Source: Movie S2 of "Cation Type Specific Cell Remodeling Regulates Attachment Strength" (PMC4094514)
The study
The authors culture fibroblasts and fibrosarcoma cells on coated glass, apply fluid shear in buffers with defined magnesium and calcium, and test how these cations and the matrix protein affect adhesion.

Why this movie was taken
It follows live cells during shear, to complement cells fixed after spinning on a disc. The cells were cultured on fibronectin and then exposed to flow of about 400 dynes/cm2 in a narrow parallel-plate chamber (2 mm wide, 80 µm high). The buffer is phosphate-buffered saline with both magnesium and calcium (0.5 mM and 1 mM in the study's standard buffer); a companion movie uses magnesium without calcium. The caption does not name the cell type; the surrounding text suggests mouse NIH 3T3 fibroblasts. Single panel, live imaging at 10x for 5 min during shear; no fluorescent marker is mentioned. No clock, scale bar or flow arrow is seen in the first and last frames; frame interval and flow direction are not given.

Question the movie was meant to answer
How do the shape, position and attachment of individual spread cells behave over minutes of strong shear when both cations are present?

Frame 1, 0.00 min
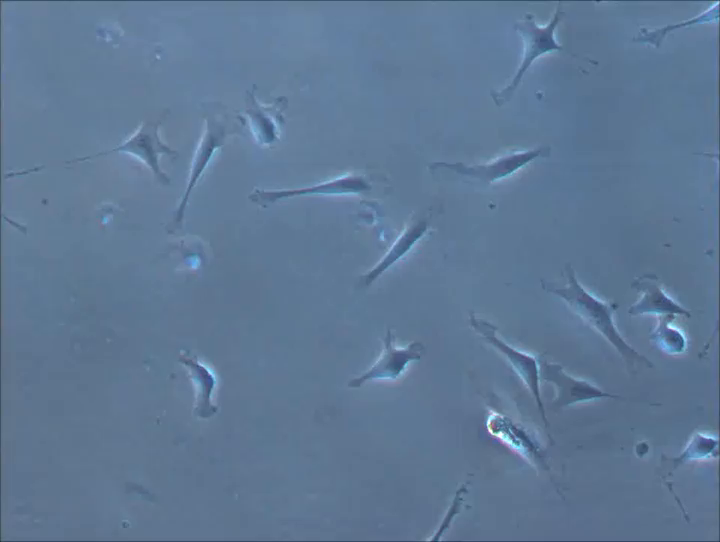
These cells, probably NIH 3T3 fibroblasts, hold onto fibronectin through integrins, heterodimeric receptors that grip the matrix outside and couple through talin, vinculin and other adaptors to contractile actin inside. Integrin heads need bound divalent cations to engage ligand: in other work, magnesium generally supports binding, while calcium can stabilise or inhibit it depending on site and concentration. With both present, the flow asks whether these bonds, clustered in adhesions, can hold against about 400 dynes/cm2, far above typical arterial shear, and whether the cells reshape as they resist.

At the start most cells are attached and polarised. They are spindle-shaped or stellate, with thin dark bodies and tapering processes, some ending in broadened tips that are probably anchored; adhesions themselves are not resolved. The long axes point in several directions, so the population shows no common alignment with flow. Cells are sparse, with only a few touching, so resistance must come mostly from the matrix. A few are less secure-looking: one rounded cell beside a triangular neighbour and one granular, elongated cell are strongly phase-bright, hence thicker and probably partly retracted or unhealthy. Whether flow caused this, or it preceded flow, a single frame cannot tell.

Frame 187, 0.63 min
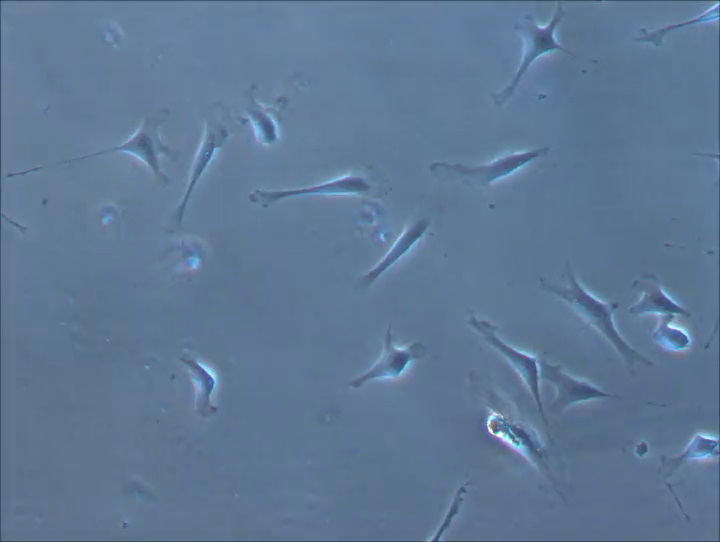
The adhesions are holding: every spread cell followed here is still in place after about 40 s of flow, and the long tails and broadened tips remain anchored. The shear is instead being taken up, or answered, by slimming between those anchors. It is plainest in the short curved cell and the small multi-armed cell, whose bodies narrow while their ends stay put; the other spread cells slim much less, and the triangular cell near the granular one keeps its full area. Lateral adhesions probably let go in the two slimming cells, or actomyosin pulled their sides in, while the end adhesions held.

The weakly spread rounded cell deforms most visibly. Its body becomes oval and leans away from its triangular neighbour, still tethered by a narrow neck, as expected for a tall body that catches more drag, though active contraction could contribute. A faint, fibrous veil becomes clearer beside the granular cell, either a thin protrusion or retraction fibres; focus could contribute. No common alignment has emerged.

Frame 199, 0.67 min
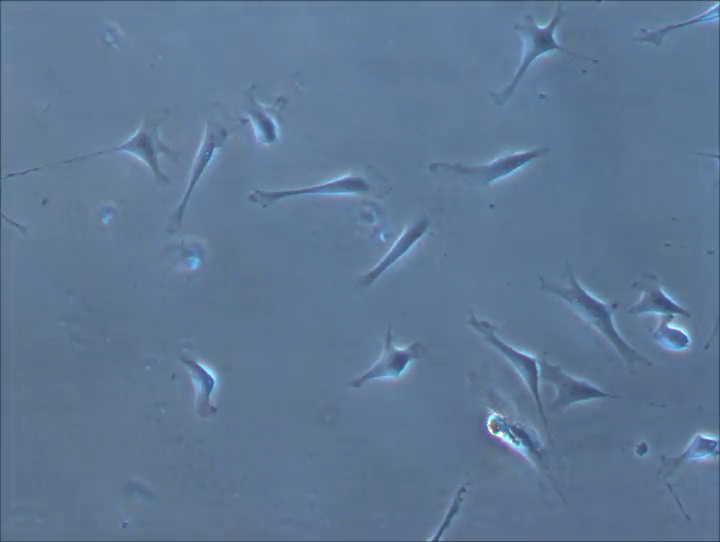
The cells do not visibly change over these two seconds or so. Every body, tail and broadened tip stays in place, and the rounded cell keeps its oval, leaning shape on the same narrow neck, neither stretching further nor springing back. At this moment its tether and the adhesions behind it seem to balance the drag, although slow creep would not show over so short a time.

The thin margins are also steady, with no edge seen peeling or snapping back, so the earlier trimming is not running fast enough to see here. That fits gradual adhesion turnover and actomyosin contraction over tens of seconds, but small releases separated by pauses would look the same. Individual integrin bonds may still be breaking and re-forming inside the adhesions, below what phase contrast can resolve.

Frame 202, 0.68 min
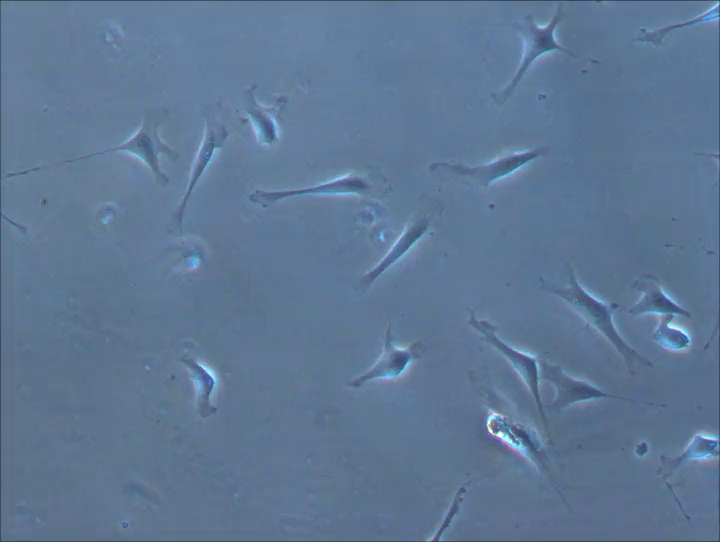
The cells are still holding, and the spindle keeps a thin sheet of lamella beyond its upper end. Its faint, ruffled outline becomes distinct within about a second, as do the fine tail of the triangular cell near the granular one and other faint tips. Fibroblast lamellae, driven by actin polymerisation, typically advance only micrometres per minute, so these margins cannot have grown out just now. They were there all along, hidden by video compression, since faint detail sharpens across the field at once.

Peripheral adhesions under such thin sheets therefore seem to be holding along with the older ones at the cell ends. The short curved cell and the small multi-armed cell stay slimmer than at the start even with this sharper detail, so their narrowing is real. Bodies and anchored tips have not shifted, and the rounded cell remains tethered in its leaning shape, so its deformation also stands.

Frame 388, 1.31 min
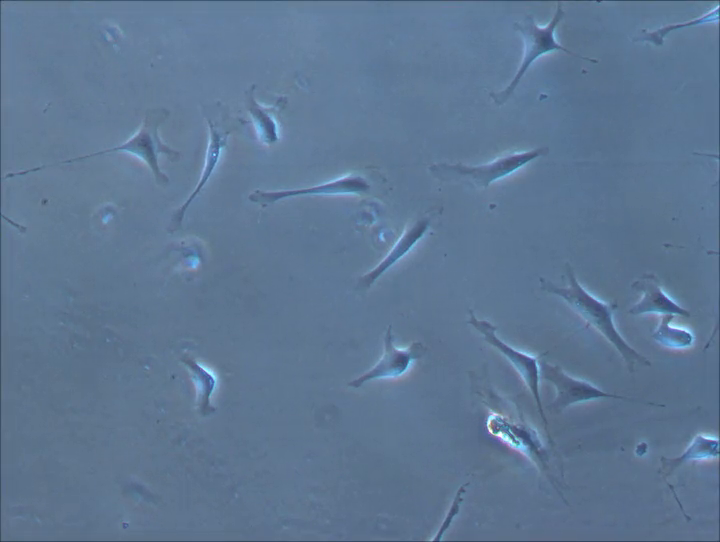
The cells still hold their positions after nearly 80 s of flow, but some are changing shape between fixed anchors. The clearest is the spindle beside the long-tailed cell: its body narrows gradually and bows slightly while both ends stay attached. The narrowing builds up over tens of seconds, so it is more than the flicker in faint detail noted earlier. Actomyosin tension is probably drawing in the sides as weaker lateral adhesions release, leaving the load on the end adhesions; drag on the body could add to the bend.

The rounded cell stretches a little further from its triangular neighbour and becomes more hooked, yet its neck holds. That suggests slow, viscoelastic yielding of a poorly spread body rather than detachment. Most other spread cells also slim, by roughly a tenth to a quarter of their dark area, and the small multi-armed cell by more; the triangular cell near the granular one does not. None turns toward a common axis, so cells share a slow loss of breadth but differ in how fast it goes.

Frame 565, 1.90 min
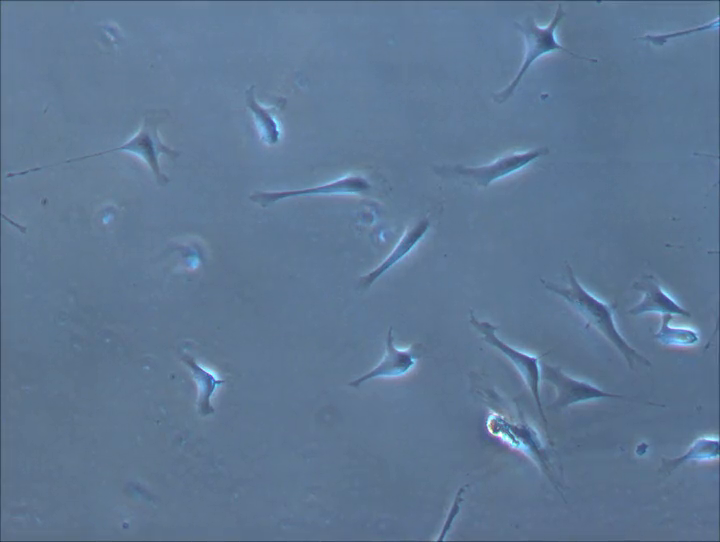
The spindle that had been narrowing and bowing now loses its hold in two steps. Its upper end comes free at about 1.44 min; within a second the whole cell swings about its still-anchored lower tip and lies stretched straight out, and about a second later it is gone, with no visible remnant. More than 80 s of slow shape change thus ends in about two seconds, which fits load passing to fewer integrin clusters until the last give way together, as shared-load models of detachment predict [PMC6857480]. The broken link, whether integrin–fibronectin, cytoskeletal or fibronectin–glass, cannot be seen. Its streaming body also shows which way is downstream.

The other followed cells remain, so both cations do not protect every cell equally. The short curved cell has drawn out a small pointed spur, and the rounded cell is flatter and longer on its neck; both extend downstream, so drag is the likely cause. A thin process beside the foot of the cell at the lower edge of the group bows downstream and then vanishes at about 1.62 min, so its anchors released while that cell's body held.

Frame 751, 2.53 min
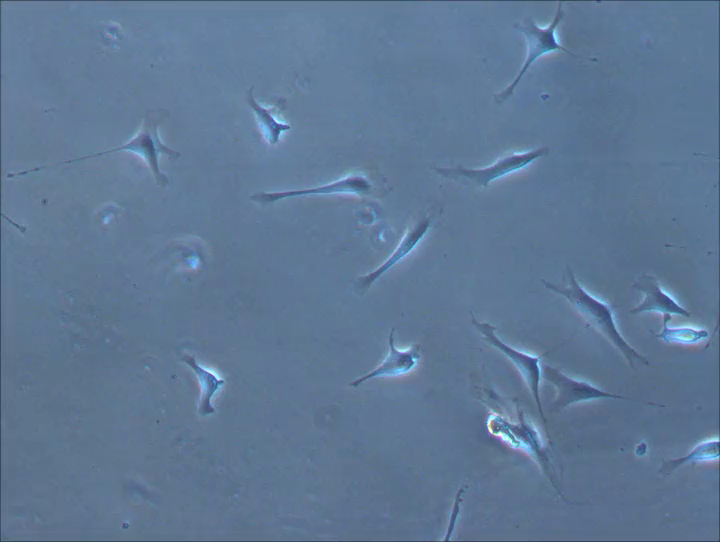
Another attachment fails at the start of this interval. The slender process reaching into view beyond the stellate cell pulls in the lobe of its broadened tip at about 1.90 min and is gone within a second. It leaves a faint streak where the tip had been, which shrinks to a small spot but persists, so a little membrane or adhesive material was probably torn off and left on the fibronectin. That would place at least part of the break inside the cell rather than at the integrin–fibronectin bond. Its body lay outside the field, so whole-cell detachment is likely rather than shown.

Other cells yield without letting go. The short cell near the long-tailed one draws out a side spur from about 2.2 min, and keeps it while its upper end stays anchored. Drag probably pulled part of the body sideways after local adhesions released, though contraction around a remaining anchor could leave a similar point. The rounded cell narrows further and ends in a small knob, its neck still holding. Both extend downstream, the way the lost spindle streamed. Most well-spread cells keep their anchored ends but go on slimming, consistent with load moving onto fewer adhesions.

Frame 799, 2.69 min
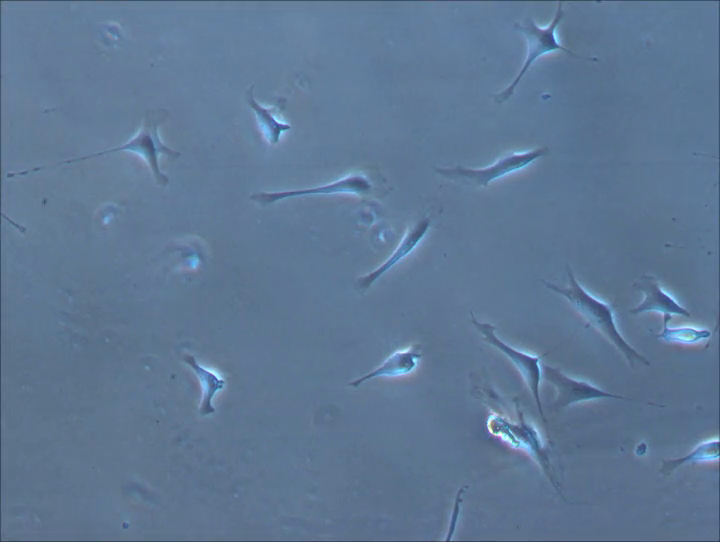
The small multi-armed cell loses one anchor but keeps the rest of its hold. Its upper arm stands attached until about 2.64 min, its freed tip bends over by 2.65–2.66 min, and by 2.67 min the arm lies down on the body and is no longer distinct, leaving a teardrop-shaped cell held by its long tail and probably by adhesions under the opposite end. The tip's adhesions probably failed first, after which drag swung the freed arm over and elastic recoil or actomyosin tension pulled it in. About two seconds is too fast for ordinary retraction driven by adhesion turnover, though the arm may be folded against the body rather than absorbed.

The loose tip bends downstream, the way the first spindle swung, so the flow and not only contraction moves it. The remaining anchors now probably carry more load, but they hold here. The other cells barely change over these ten seconds.

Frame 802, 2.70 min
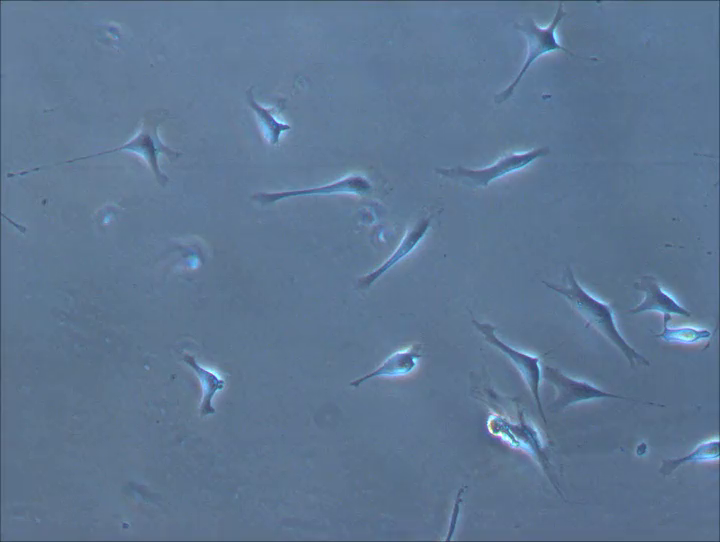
The cells do not visibly change in this fraction of a second, and the small multi-armed cell keeps its new teardrop shape. Its tail tip has not slipped, and its body neither swings further nor rounds up, so losing the upper arm has not set off an immediate run of failures. The remaining adhesions probably took up the extra load, although the first spindle narrowed for tens of seconds before it let go, so this brief hold says little about the cell's longer survival. Short, fine projections persist at its blunt end, consistent with some attachment there or with remnants of the folded arm.

The other cells keep their anchors, and the rounded cell stays on its neck. The finest cell tips look crisper, but detail sharpens across the whole field at once, as at 0.68 min, so this is compression rather than new protrusion. With that detail restored, most spread cells are clearly slimmer than in the first minute, though their end anchors have survived more than two and a half minutes of shear.

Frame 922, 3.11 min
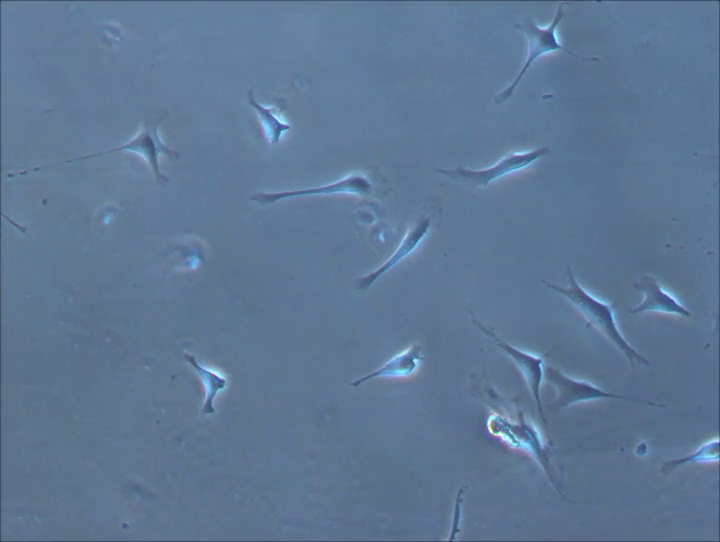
The rounded cell has finally lost its hold. Its upstream edge draws in over about ten seconds, and small projections there, probably its own feet on the fibronectin, fade; at about 3.10 min the body slips downstream and hangs from the neck alone, and within a second it is gone, body and neck together. As with the first spindle, minutes of slow yielding end in a rapid failure once only the last anchor carries the load. Its tall, poorly spread body probably met high drag with little adhesive area. The triangular neighbour neither moves nor visibly recoils, so its own matrix adhesions hold and the neck gave way without peeling it off. Whether that neck gripped the neighbour or the fibronectin beside it remains unclear.

The long cell above the granular one loses most of the broad sheet at its upper end between about 2.9 and 3.05 min, leaving a narrow, strand-like process whose tip stays in place. Release of the margin, with or without contraction, has probably concentrated the load there. The teardrop-shaped cell survives, so losing one arm has not doomed it so far.

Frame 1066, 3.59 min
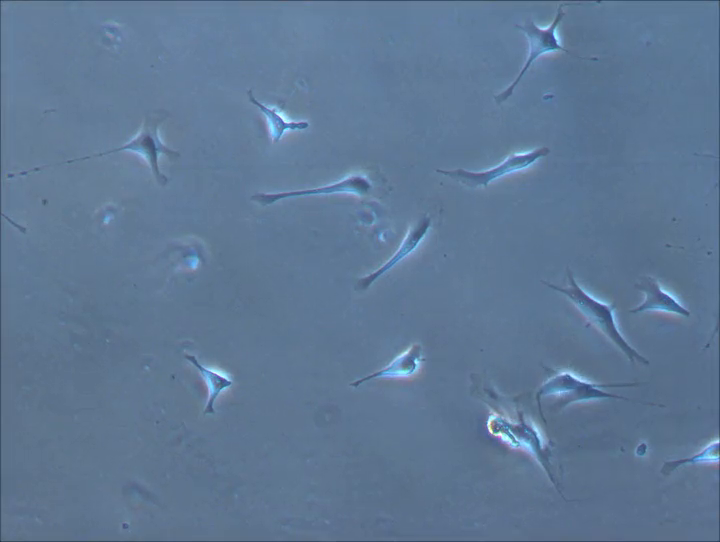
The long cell above the granular one loses its upper anchor and swings over its triangular neighbour. Its upper process, already thinned to a few strands, holds until about 3.58 min. Within a second the body has folded across, the freed process streams out beside the neighbour's tail, and the curved lower tail still holds. The earlier loss of breadth at that upper end now looks like a prelude to release. The neighbour's own tail has not moved, so it may now help hold the swung cell, by contact or cell–cell adhesion. The freed arm points downstream, the same way the first spindle swung about its last anchor.

At the lower border, the process entering the field disappears within a second at about 3.31 min, so another anchor has failed, with whole-cell loss likely but unseen.

The short cell near the long-tailed one draws its spur into a longer, knobbed strand from about 3.35 min. Drag is probably pulling out poorly anchored membrane and cytoplasm, and the knobs may reflect membrane tension where cortical actin is weak. The short curved cell slims into a three-pointed shape, but holds.

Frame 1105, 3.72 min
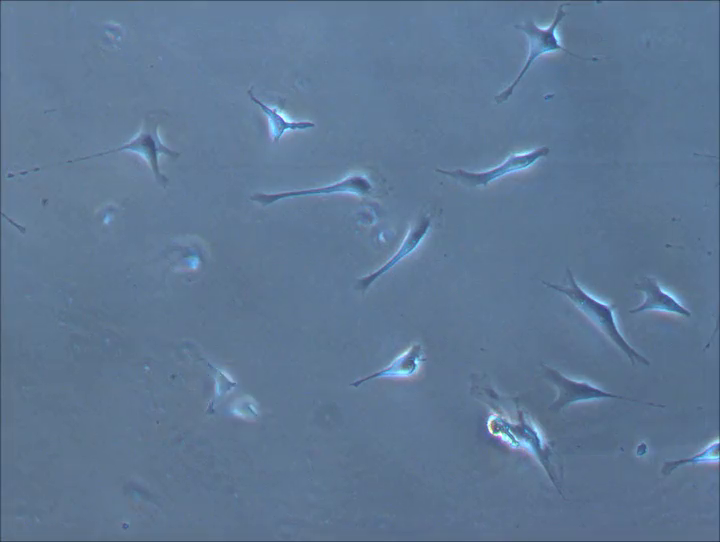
Two cells lose their grip, one completely and one caught mid-release. The swung cell is gone by 3.60 min, about half a second after folding, curved tail and streaming arm together, so its folded posture was a brief step between losing one anchor and losing the last. The triangular neighbour stays put with its tail intact, so any contact between them did not save the swung cell, and its departure did not peel the neighbour off.

The short curved cell, steady in its three-pointed shape to just before 3.72 min, abruptly fades as a blurred, rounded, phase-bright body appears beside its lower foot, on the downstream side. Most likely its body has torn loose and recoiled. The fainter outline keeps the old position and shape, so it is probably the cell's image from just before release blended with the moving body, rather than membrane left on the fibronectin.

The short cell near the long-tailed one draws its spur longer and thinner, probably still yielding viscoelastically. The teardrop-shaped cell holds a minute after losing its arm.

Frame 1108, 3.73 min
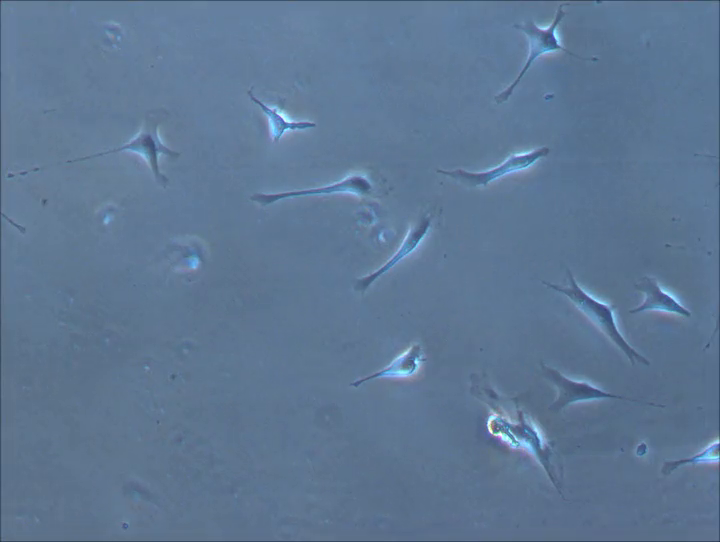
The short curved cell has completed its release: the rounded body beside its lower foot and the faint three-pointed outline both vanish within about a second, probably swept away by the flow. A firmly stuck remnant should have outlasted the body, so most of the cell seems to have left together. The faint mark near its former upper tip was already there beforehand, so it is not evidence of residue.

The cell slimmed over minutes and then held its three-pointed shape until seconds before leaving, so apparent stability did not mean a secure hold. Its few remaining adhesions probably failed almost together once load shifted among them, with elastic recoil rounding the freed body. Which link broke remains unseen.

The neighbouring spindles and the teardrop-shaped cell do not shift, so this failure stays confined to one cell.

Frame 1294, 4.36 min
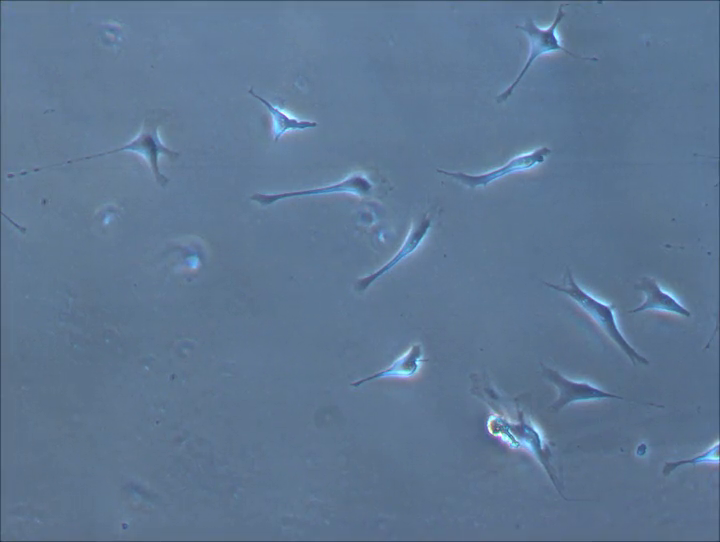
After the cluster of failures in the preceding minute, no followed cell detaches over these 38 s, so the weaker cells may already have gone, leaving a better-anchored group, although a quiet spell could also be chance. The survivors keep yielding at their edges. The granular cell keeps its veil and body in place, while a fine strand from its tail tip becomes clearer and points straight downstream. It is probably a retraction fibre or pulled-out membrane from weak marginal adhesions.

The long spindle below the stellate cell keeps its place and its downstream tip, but a rounded knob emerges from its flank just short of that tip after about 4.26 min. That suggests a patch of margin has come free and is being pushed out, though its other adhesions hold. The teardrop-shaped cell narrows slightly at its blunt end, and its tail stays anchored about 100 s after it lost its arm, so losing one anchor does not quickly doom every cell. The short cell's knobbed strand stops lengthening from about 3.9 min, as if drag on it is now balanced.

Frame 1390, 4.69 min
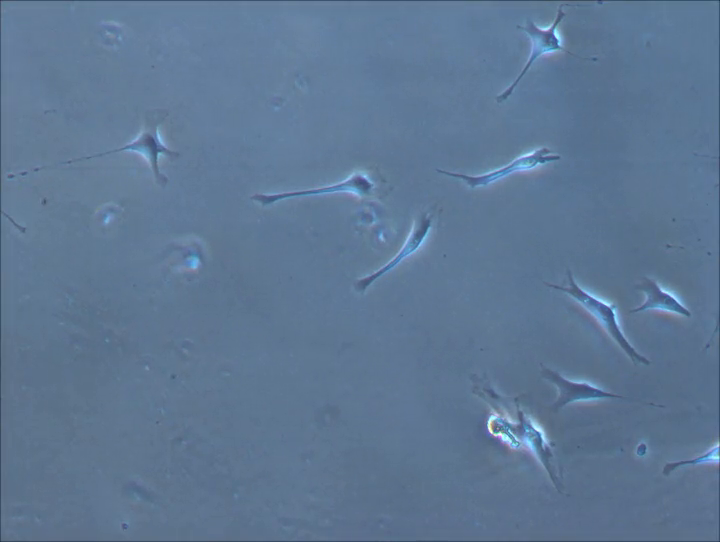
Two of the yielding cells now let go, so the quiet spell was a pause rather than a sign that only secure cells remained. The short cell near the long-tailed one frees its lower corner at about 4.43 min, rounds up within a second while still held by its upper process, then is gone by 4.45 min. Only a faint patch stays on the substrate, where its second upper arm had ended, so that arm had probably broken away earlier and left material behind. The teardrop-shaped cell holds to 4.68 min and is gone within a second, tail included and without visible remnant, about two minutes after losing its arm. Probably their few remaining adhesions weakened invisibly, until one failure overloaded the rest.

The long spindle below the stellate cell draws the knob beside its downstream tip into a narrow spur from about 4.45 min while its tip and body hold, so drag is probably pulling out a freed edge. The granular cell's trailing strand shortens from view, though its body and veil stay. Most remaining well-spread cells barely change.

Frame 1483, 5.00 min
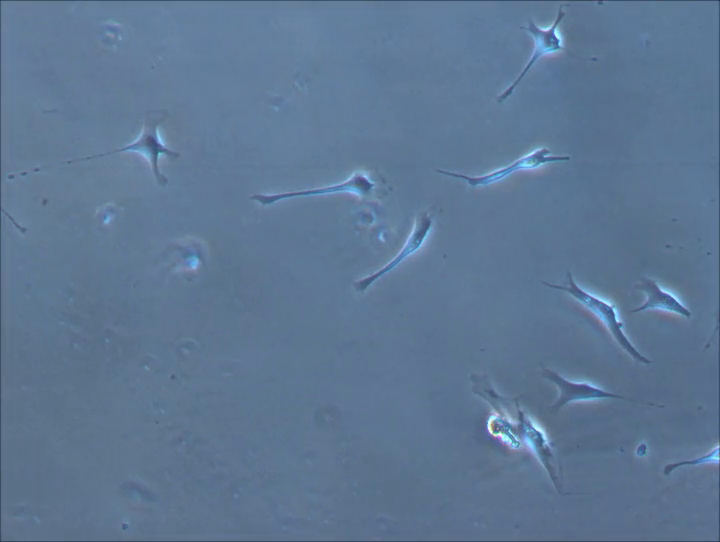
No followed cell detaches in these last 19 s, but the long spindle below the stellate cell keeps yielding. Its downstream spur lengthens into a thin, straight rod, more slowly than when it first emerged and perhaps slower still in the last three seconds, while the body and opposite tip stay put. Drag is probably drawing out a freed edge against membrane tension and cortical actin; active protrusion could look similar, but the downstream direction favours drag. The spindle with the forked upper end grows a small round bump on its downstream flank over the last five seconds, either a bleb or a newly freed edge like the knob that preceded the rod. The granular cell's tail again trails a fine downstream strand.

Over five minutes, six followed cells have left, one at a time and each in a final release of about a second or two. Most well-spread cells keep their places and orientations, slimmer but without turning along the flow. With both cations present, adhesion therefore varies from cell to cell, probably with the number of anchors sharing the load. This movie alone cannot isolate calcium's contribution.

